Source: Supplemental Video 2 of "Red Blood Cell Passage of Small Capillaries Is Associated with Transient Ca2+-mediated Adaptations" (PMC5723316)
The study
The authors stimulate healthy human red blood cells mechanically (osmotic swelling, micropipette touch, microfluidic constrictions), image intracellular calcium, and test drugs acting on ion channels.

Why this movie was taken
It is the drug-treated version of the constriction experiment. Cells loaded with the calcium dye Fluo-4 were preincubated with 1 µM GsMTx-4, an inhibitor of mechanosensitive channels including Piezo1, and pushed by a syringe pump through parallel channels 5 µm high and 8 µm wide, with constrictions 3 µm wide and 10 µm long. Confocal fluorescence, 500 ms exposure, appears in a "fire" colour table (dark blue low, through red and orange, to white high). Single view, several channels; no printed clock or scale bar; frame interval not stated.

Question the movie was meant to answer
How do red blood cells treated with GsMTx-4 behave in channels with constrictions, in movement, shape and Fluo-4 signal?

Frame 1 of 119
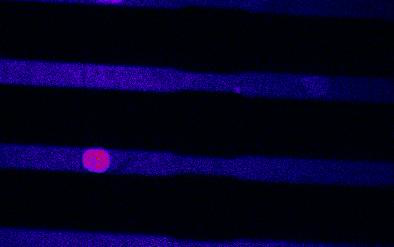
The red blood cell here faces a test of whether being squeezed lets calcium in. It has no nucleus, and its hemoglobin-filled cytoplasm is enclosed by a membrane on an elastic spectrin skeleton, so it can fold through capillaries narrower than itself. Resting cytosolic calcium is kept very low, near 0.1 µM or less, by the plasma membrane calcium pump against more than a millimolar outside. In other work, membrane tension opens Piezo1, and the calcium that enters can activate Gardos potassium channels, causing potassium and water loss. GsMTx-4 should blunt that entry, so the question is whether Fluo-4 still rises during or after passage.

At this moment one whole cell sits in the wide part of a channel, beside but not in the narrowing. It nearly spans the channel with a smooth, rounded outline, so the constriction is not yet deforming it. Its Fluo-4 signal is intermediate and fairly even, a baseline for comparison but not an absolute calcium level. Another cell is only glimpsed at the edge of the field. The fainter signal filling the channels is probably dye in the medium, perhaps with blur from passing cells. The narrowing looks milder than the stated 3 µm, so the squeeze may be gentler too. Flow direction cannot be judged yet.

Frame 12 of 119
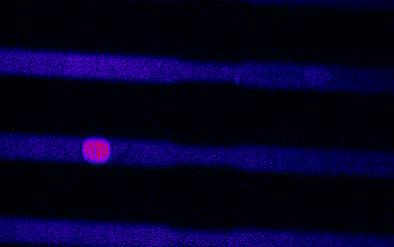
The red blood cell stays parked in the wide part of its channel and keeps a steady calcium level, so the squeeze test has not begun. Its distance to the narrowing and its rounded outline do not change. The whole chip shifts sideways near the end of the interval, carrying the cell and channels together and taking the neighbouring cell out of view, so this is not cell movement. With 500 ms exposures, the cell has held still for at least about 5 s, which suggests that pressure across this channel is very low, or that friction or adhesion to the walls is holding the cell.

Fluo-4 stays intermediate with no sustained rise; the slightly changed texture after the shift probably reflects motion or focus. The calcium pump is probably matching a small resting leak. This stability gives a useful baseline but cannot yet show that GsMTx-4 blocks anything, because no new deformation has challenged Piezo1.

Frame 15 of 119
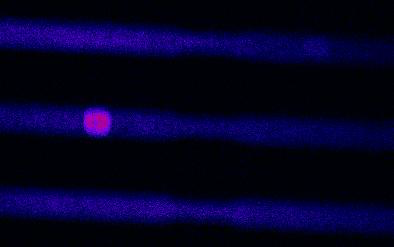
The red blood cell is still neither advancing nor being squeezed, so its mechanosensitive channels have met no new challenge. It keeps its distance from the narrowing and its rounded outline while the whole chip continues to drift, carrying the cell and channels together. Stage drift therefore explains its apparent travel.

Its Fluo-4 signal stays intermediate and ends slightly dimmer and softer-edged. The chip now moves by nearly half a cell width per frame, and the channel walls that face this motion soften too, so smear during the long exposure explains this better than calcium being pumped out. The cell probably still balances a small leak against the calcium pump, which extends the baseline but says nothing yet about GsMTx-4.

In the neighbouring channel, beyond its narrowing, a faint cell-sized patch also stays fixed relative to the walls. It could be a poorly loaded or out-of-focus cell, or a ghost that has lost its contents; its weak signal cannot be read as low calcium. If it is a cell, it too is stationary, which would fit little flow here.

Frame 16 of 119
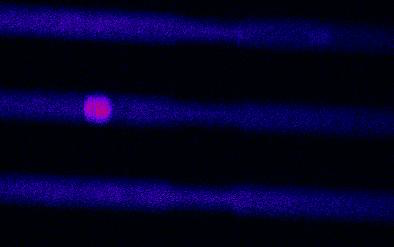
The red blood cell remains at rest in the wide part of its channel, and nothing here suggests that its mechanosensitive channels have been activated. The cell and all the channels shift sideways together while its distance to the narrowing stays essentially the same, so this is again stage movement, not transport by flow. Its outline remains rounded, with no stretching toward the narrowing as would be expected if pressure were starting to push it in.

Fluo-4 stays at the same intermediate level. The side toward the narrowing is slightly brighter, but it has been so since the start, so this is probably how the cell's thickness is laid out in the light path and not a new local calcium entry. The calcium pump probably still offsets a small leak. The faint patch in the neighbouring channel persists beyond its narrowing, without a clear displacement or gain in signal. Without a squeeze, steady calcium cannot be credited to GsMTx-4.

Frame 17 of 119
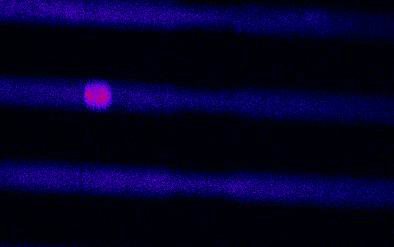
The red blood cell remains at rest upstream or downstream of its narrowing (flow direction is still unknown), and its membrane meets no new squeeze. The cell and all the channels shift together across the field by about half a cell width, while the cell's distance to the narrowing stays the same, so the stage moved and flow did not carry the cell. Its outline stays rounded, with no tongue drawn toward the narrowing.

Fluo-4 keeps its intermediate level, so the calcium pump is probably still matching a small leak. The signal now looks slightly two-lobed with a dimmer middle. A biconcave cell, thinner at its centre, could give that pattern, but the difference is no larger than the texture changes seen before and does not show local calcium entry. The faint patch in the neighbouring channel persists without a clear move of its own. GsMTx-4 remains untested here.

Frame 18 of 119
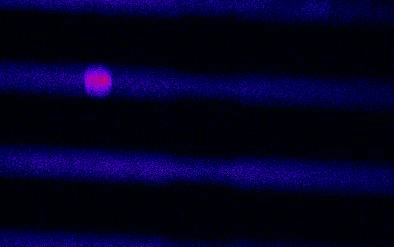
The red blood cell is still at rest and unsqueezed: it keeps its place relative to the narrowing and its rounded outline, while the cell and all the channels shift together across the field as the stage moves again. Pressure has therefore not begun to drive it in, and its membrane has received no visible new stretch that could open Piezo1.

Fluo-4 remains intermediate overall, so calcium leak and pump are probably still in balance. The two-lobed pattern has given way to a single, slightly brighter patch off centre, toward the narrowing. That side has been the brighter one since the movie began, so the patch is no new event; it probably marks a thicker or tilted part of the cell, while the brief two-lobed look was noise and smear. A local calcium entry is also unlikely, because calcium should spread through so small a cell well within one exposure. The faint patch in the neighbouring channel keeps its place too. The baseline is longer, but GsMTx-4 is still untested.

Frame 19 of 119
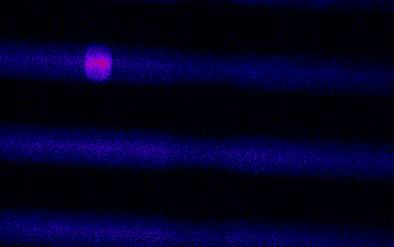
The red blood cell is still at rest in the wide part of its channel, with no push into the narrowing and so no visible new stretch on its membrane. It keeps essentially the same distance from the narrowing while all the channels shift together across their width. The cell looks taller across the channel, but the channels broaden and soften in the same direction, so stage motion during the 500 ms exposure has probably smeared it; a real flattening against the walls is unlikely. Its length along the channel is unchanged.

Fluo-4 is now strongest in a central band with dimmer margins. The same smear would produce this, since only the middle of the cell overlaps itself throughout the exposure, so it does not show calcium leaving or a local entry. Calcium leak and pump are probably still in balance. The faint patch in the neighbouring channel has been carried out of view, leaving its identity unresolved, and GsMTx-4 is still untested.

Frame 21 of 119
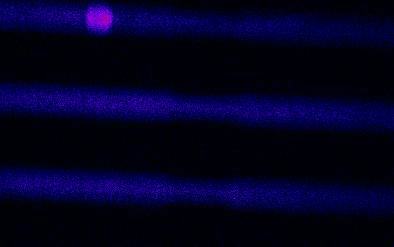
The red blood cell remains at rest and unsqueezed, and its rounded shape returns as the image sharpens. At the previous view it looked tall across the channel; now it is again slightly longer than it is wide, and the channel walls are crisper too. This supports the view that stage motion smeared the cell and that it never flattened against the walls. The cell and channels are still carried sideways together, with its distance to the narrowing unchanged, so flow is not transporting it.

Fluo-4 again fills the cell more evenly, and losing the dim margins along with the smear confirms that they were not calcium leaving the cell. The signal is, however, about a fifth lower than at the start. The cell now lies nearer the field edge and some smear remains, so weaker light collection is more likely than calcium clearance. Calcium leak and pump are probably still balanced. The two neighbouring channels now in view hold no distinct cell near their narrowings, so no other cell is being tested, and the calcium signal here still says nothing about GsMTx-4.

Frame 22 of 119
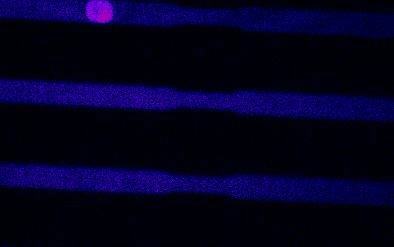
The red blood cell is still parked and unsqueezed, and the sharper image shows that it fills the channel closely enough to reach the wall on the side that stays in view. Such contact could hold the cell by friction or adhesion when driving pressure is low, though resting against a wall is a much milder load than entering the narrowing. Its distance to the narrowing is unchanged while the cell and channels shift together again, so flow has not moved it. Its outline is smoothly rounded with no tongue, which supports the earlier reading that its tall shape was smear.

Now sharp, the cell is still about a fifth dimmer than at the start, so smear alone was not the cause. The medium beside it is dimmer too, which points to its place near the field edge and not to calcium clearance; leak and pump are probably still balanced. The side toward the narrowing is clearly the brighter one and the other holds a dimmer area, as a tilted biconcave disc would show. The crisp walls confirm that the narrowing is mild, about two thirds of the channel width, so even passage might stretch the membrane less than a 3 µm gap. The neighbouring channels remain without distinct cells, and GsMTx-4 is still untested.

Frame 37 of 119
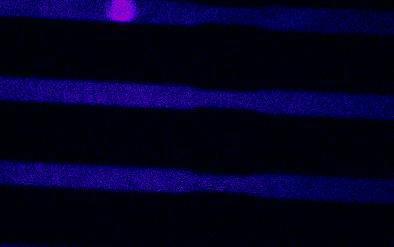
The red blood cell is still held in place and unsqueezed, so its membrane has met no new stretch that could open Piezo1. The stage carries the cell and all the channels along the channel axis, then slightly back, but the cell's distance to the narrowing is essentially unchanged. It stays against the one wall in view without sliding, so weak driving pressure or wall friction still explains the hold, now for at least about 18 s in total.

Fluo-4 remains intermediate, so calcium leak and pump are probably still balanced. A dimmer area inside the cell now persists through the still frames, which makes a biconcave dimple likely and noise unlikely. It first lies on the side away from the narrowing and sits at the middle once the stage has moved, so the disc may have tilted slightly in place, though a changed optical section would look the same. The bright core with soft margins on its two sides along the channel coincides with the stage reversal, so it is probably smear and not calcium redistribution. The neighbouring channels still contain no distinct cells, leaving GsMTx-4 untested.

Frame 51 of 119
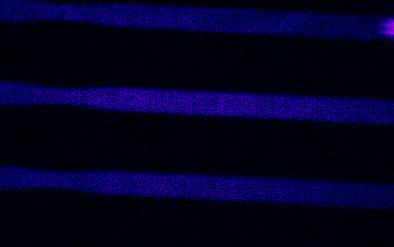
The first red blood cell stays at rest, still unsqueezed, until the stage carries it out of view, so its exit does not mean it passed the narrowing. Its distance to the narrowing stays roughly constant while it is visible, extending the hold to at least about 24 s. When last seen it is longer and dimmer along the channel, but the channel features slide the same way, so this is smear and not stretching or calcium loss. Until then its dimmer centre persists through the still frames, as a biconcave dimple would, so the parked cell has kept its disc form.

The edge of a cell now appears in the same channel, far beyond the narrowing. It is probably a second cell brought into view by the stage; a very fast passage of the first was not seen. Its visible part shows intermediate Fluo-4, without an obvious calcium surge, though signal falls toward the field edges. Whether it was squeezed earlier is unknown, so it cannot yet test GsMTx-4.

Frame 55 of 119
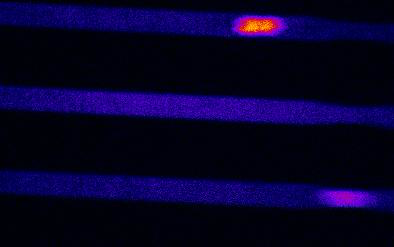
The second red blood cell is at rest in the wide stretch between two narrowings, while a third, in another channel, appears to lie at or inside a narrowing, the first cell here that may be under a squeeze. Both cells shift along the channels by about the same amount as the narrowings, so the stage is moving and flow is not clearly carrying them. The third cell is slimmer than the second, as a cell folded into the gap would be, but stage smear makes the length of both unreliable.

Fluo-4 in the second cell climbs steeply over the first few frames, then changes little. It rises as the cell leaves the dim field edge, so uneven light collection probably explains much of it; the earlier intermediate reading there was likely an underestimate. Real calcium entry is not excluded, but no new deformation accompanies it. The third cell's signal stays moderate, without an obvious surge, but it sits near the edge and its entry was not seen, so GsMTx-4 block remains unproven.

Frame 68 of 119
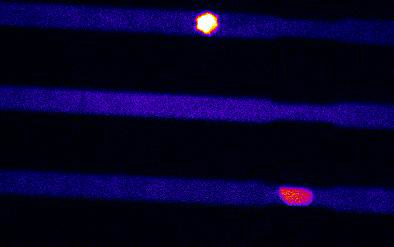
Two cells now show contrasting calcium states at rest. The third red blood cell is confirmed inside a narrowing, lodged and deformed: it reaches both walls, with one end blunt and the other slanted. Over at least 5 s of held squeeze it neither advances nor changes shape, and Fluo-4 stays steady, with no progressive calcium entry. That fits GsMTx-4 blunting Piezo1. Its level is, however, somewhat above that of the first, unsqueezed cell, so an unseen response at entry could have come earlier; a folded, thicker cell or heavier dye loading could do the same, and no untreated cell is here for comparison.

The second cell, unsqueezed in the wide part, is compact, angular and bright enough to saturate the display. Its calcium is probably high; entry could have opened Gardos channels and shrunk it toward a spheroid or spiky form, although heavier dye loading or a thicker cell could also contribute. Both cells sharpen and brighten as the stage stops, so smear had hidden their shape and spread their signal, on top of the loss near the field edge. Saturation would mask any further rise in the second cell.

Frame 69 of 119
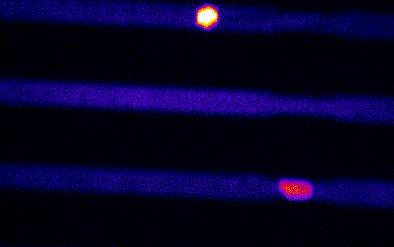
Both red blood cells hold their state: the third stays lodged in its narrowing and the second stays at rest in the wide part of its channel. The cells and all the channels shift together across the channel width, and neither cell moves along its channel relative to the narrowings, so the stage has moved again and pressure is not pushing the squeezed cell through.

The third cell keeps its blunt and slanted ends and its moderate Fluo-4. Its softer margins on the wall sides match the blurred channel walls, so they are smear and not calcium loss. Held deformation still brings no visible calcium rise, which fits GsMTx-4 block but, with no untreated cell and the entry unseen, does not prove it.

The second cell remains saturated at its centre, so its calcium is probably still high. Its angular outline looks rounder under the same smear, so its true shape, and any shrinkage through Gardos channels, remains uncertain.

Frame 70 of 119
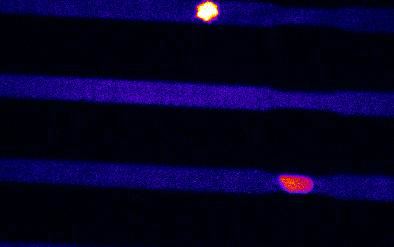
The second red blood cell now looks crenated, with several short points around a compact body, which favours the spiky (echinocyte) form over a smooth spheroid. The points appear as cell and channel edges sharpen together, so its rounder look a frame ago was smear and the spikes did not form in this interval. Its Fluo-4 stays saturated at the centre. High calcium with crenation fits Gardos-driven potassium and water loss, but in other work contact with glass, high pH or ATP depletion also crenates red cells, and this cell's history is unknown. If the brightness is calcium and not heavy dye loading, GsMTx-4 has not kept calcium low in this cell.

The third cell stays lodged in its narrowing, with the same blunt and slanted ends, while stage motion shifts everything slightly across the channels. Its slightly brighter Fluo-4 comes with the sharper outline, so calcium entry is not needed to explain it. Its blunt end, the one nearer the field edge, is dimmer; light collection falls off that way, and calcium should even out within one exposure, so this is not a calcium gradient.

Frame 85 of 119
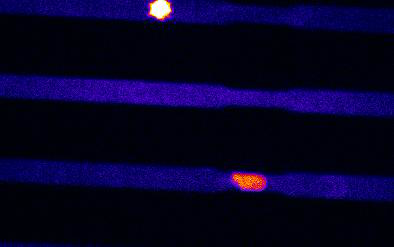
The third red blood cell stays wedged in its narrowing, now for at least about 14 s, and still neither advances nor relaxes its blunt and slanted ends, so driving pressure does not overcome wall friction and the cell's resistance to deformation. Its Fluo-4 holds steady at first, rises by roughly a sixth only while the stage carries the cells and channels along the channel axis, then holds again once the chip stops. The move brings the cell toward the field centre, where the medium is brighter, and the other objects in view brighten with it, so uneven light collection probably explains most of the rise. A calcium leak that happened to start and stop with the stage is unlikely. GsMTx-4 block remains unproven.

The second cell stays crenated and saturated, consistent with persistently high calcium. Beyond the third cell's narrowing, a faint cell-sized patch, barely visible before at the field edge, now stands out as it too nears the centre. It keeps its distance from the wedged cell. It may be a ghost that has lost its contents or a poorly loaded cell.

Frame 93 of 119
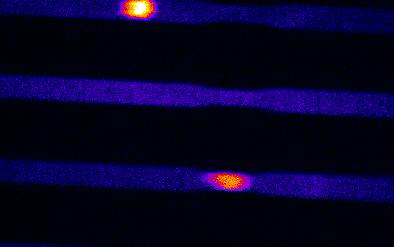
The third red blood cell has settled at a steady calcium level while still wedged in its narrowing, now for about 18 s. For most of this interval the chip is still, and its Fluo-4 neither climbs nor falls while its blunt and slanted ends keep their form. This plateau weakens the idea of a progressive delayed leak behind the earlier step, though a brief entry matched by the calcium pump is possible. Such stability fits GsMTx-4 block but does not prove it.

The second cell stays saturated and keeps its points in place, so it is neither tumbling nor visibly reversing its crenation; its calcium is probably still high. At the end both cells lengthen and dim along their channels as the narrowings slide with them, so this is stage smear, not stretching or calcium clearance.

Before that, the faint patch beyond the third cell's narrowing looked rounded with a dimmer centre, fitting a ghost or a poorly loaded biconcave cell. It also stayed put, which suggests little flow past the wedged cell.

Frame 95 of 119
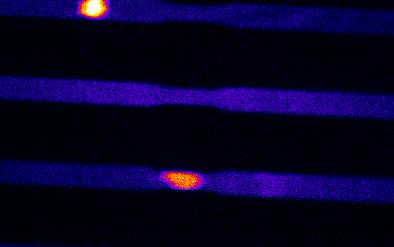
The third red blood cell stays wedged in its narrowing for nearly 20 s in total, with no sign of slipping. The stage slide draws it out most in the first of these frames; its blunt and slanted ends then begin to return with the channel edges, though some smear remains. Cells and narrowings slide along together throughout, so flow has not moved the cell. Its Fluo-4 gathers again as the smear shrinks and edges up a little as the cell nears the field centre, so light collection explains the change better than delayed calcium entry. Calcium leak and pump probably remain balanced under the squeeze, as GsMTx-4 block would allow without proving it.

The second cell is also regathering toward its compact, saturated form, so its calcium did not clear. The faint patch beyond the third cell keeps its spacing, which again suggests little flow.

Taking the wide part as the stated 8 µm makes the first cell a disc of about 8 to 9 µm, as a human red cell should be. The gap holding the third cell then looks about 5 to 6 µm wide and the cell about 11 µm long, so it is drawn out, but by a milder squeeze than a 3 µm gap would impose.

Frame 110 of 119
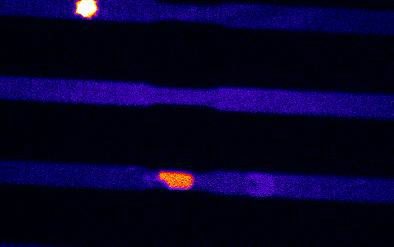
The third red blood cell holds a steady calcium level under prolonged squeeze, now for at least about 27 s, without advancing or relaxing. Once the stage stops early in the interval, its blunt and slanted ends stay the same, and its moderate Fluo-4 varies by no more than about 2% from frame to frame without a trend. The level settles a little above the last plateau, and the blunt end is now as bright as the rest of the cell; both came with the move to the field centre, so light collection explains them better than calcium. The still period is the cleanest evidence so far against a slow calcium leak: either little enters or the calcium pump removes what does. GsMTx-4 block would allow this, but the unseen entry and missing untreated cell still leave it unproven.

The second cell keeps its points in fixed places and stays saturated, so neither its crenation nor its probable high calcium visibly reverses.

Beyond the wedged cell, the faint patch keeps a small dim spot toward its near side. Its persistence suggests real structure, perhaps the dimple of a tilted, poorly loaded cell; a ghost remains possible. Its fixed spacing again suggests little flow.

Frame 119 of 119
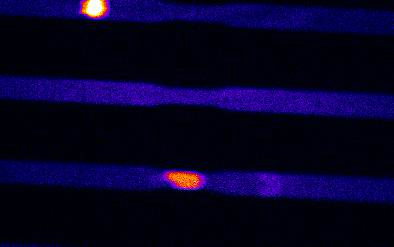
The third red blood cell ends the movie still wedged in its narrowing, with no sign of calcium entry under a squeeze held for at least about 32 s. While the chip is still, it keeps its blunt and slanted ends and even, moderate Fluo-4. In the last frames the cells, narrowings and faint patch all slide together along the channels, so the soft, rounded ends are stage smear, not release. Leak through its membrane is probably small enough for the calcium pump to match. That fits GsMTx-4 block, but a Piezo1 that opened briefly at entry and then inactivated would look the same.

The second cell stays saturated, and its points blur only with this motion, so reversal of its crenation is not shown. High calcium remains the likely reading of its brightness, though heavy dye loading could contribute.

No cell was seen entering or leaving a narrowing, so the movie shows tolerance of a held squeeze, not the response to passage.

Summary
Red blood cells keep cytosolic calcium very low by pumping it out. In other work, suction on the membrane makes Fluo-4 rise rapidly through Piezo1, and activating Piezo1 dehydrates the cell through Gardos channels (PMC4456639). Here, GsMTx-4-treated cells stay parked while the stage scans the chip; the authors' caption calls them stuck. Times are minimum estimates from the 500 ms exposure. From 0 to about 24 s, a rounded cell in a wide part holds intermediate Fluo-4 and never approaches its narrowing. Its signal drops by about a fifth as the stage takes it toward the field edge, probably an optical loss, so calcium leak and pump are probably balanced. A second cell, in a wide part, comes into view at about 25 s and a third, in a narrowing, at about 27 s. The second is compact and crenated, with saturated Fluo-4, so its calcium is probably high. The third stays wedged and deformed for about 32 s, to the end at about 59 s. Its Fluo-4 steps up twice (about 38 to 40 s and 45 to 47 s), each time only while the stage slides it toward the field centre, and is flat whenever the chip is still.

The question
The movie answers partly. For movement, none of the three cells travels relative to its channel by more than about 1 µm; the apparent travel is stage motion. For shape, the first cell is a rounded disc with a dimple (frames 1–50), the second crenated (clearest at frame 70) and the third elongated to about 11 µm, with one blunt and one slanted end, in its narrowing (frames 57–119). For Fluo-4, the first stays intermediate and the second saturated; the third is moderate, somewhat above the first, without a trend in the still periods (frames 58–67, 82–90 and 97–117). A held squeeze is therefore tolerated without progressive calcium rise. Entry, passage and recovery are not shown. In the companion untreated movie, the larger cell's brightest Fluo-4 rises by about 60% as it folds through the narrowing and is back near its start on exit, though folding may add to that. It shows a brief passage, not a held squeeze, so block by GsMTx-4 is not demonstrated here.

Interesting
1. The brightest cell is crenated and outside a narrowing. Calcium entry could explain this: chemical Piezo1 activation makes human red cells echinocytic within 30 s (PMC10113305). So could ATP depletion, glass contact or heavy dye loading. GsMTx-4 is amphipathic, so its insertion in the outer leaflet might also favour crenation (a guess). Crenation is likely from the fixed points, although saturation hides the surface; its cause is unknown. Test: a ratiometric calcium dye, a Gardos blocker and vehicle controls.

2. The wedged cell brightens only while it moves across the field, and the faint patch brightens with it. Uneven light collection probably explains most of this, so confidence in a real calcium change is low. Its level still exceeds the first cell's, so an earlier entry is not excluded. Test: image from before entry on a fixed stage with flat-field correction, with and without GsMTx-4 and external calcium.

3. Faint cell-sized patches lie beyond narrowings (frames 1 and 119). They could be ghosts lysed during passage or poorly loaded cells; the later one has a lasting dim spot suggesting a dimple. Resting untreated cells in the companion movie are also weak rings with a dim centre, so it might be an ordinary low-calcium cell. Confidence in any identity is low. Test: hemoglobin absorption imaging and a membrane dye, comparing counts before and after narrowings.

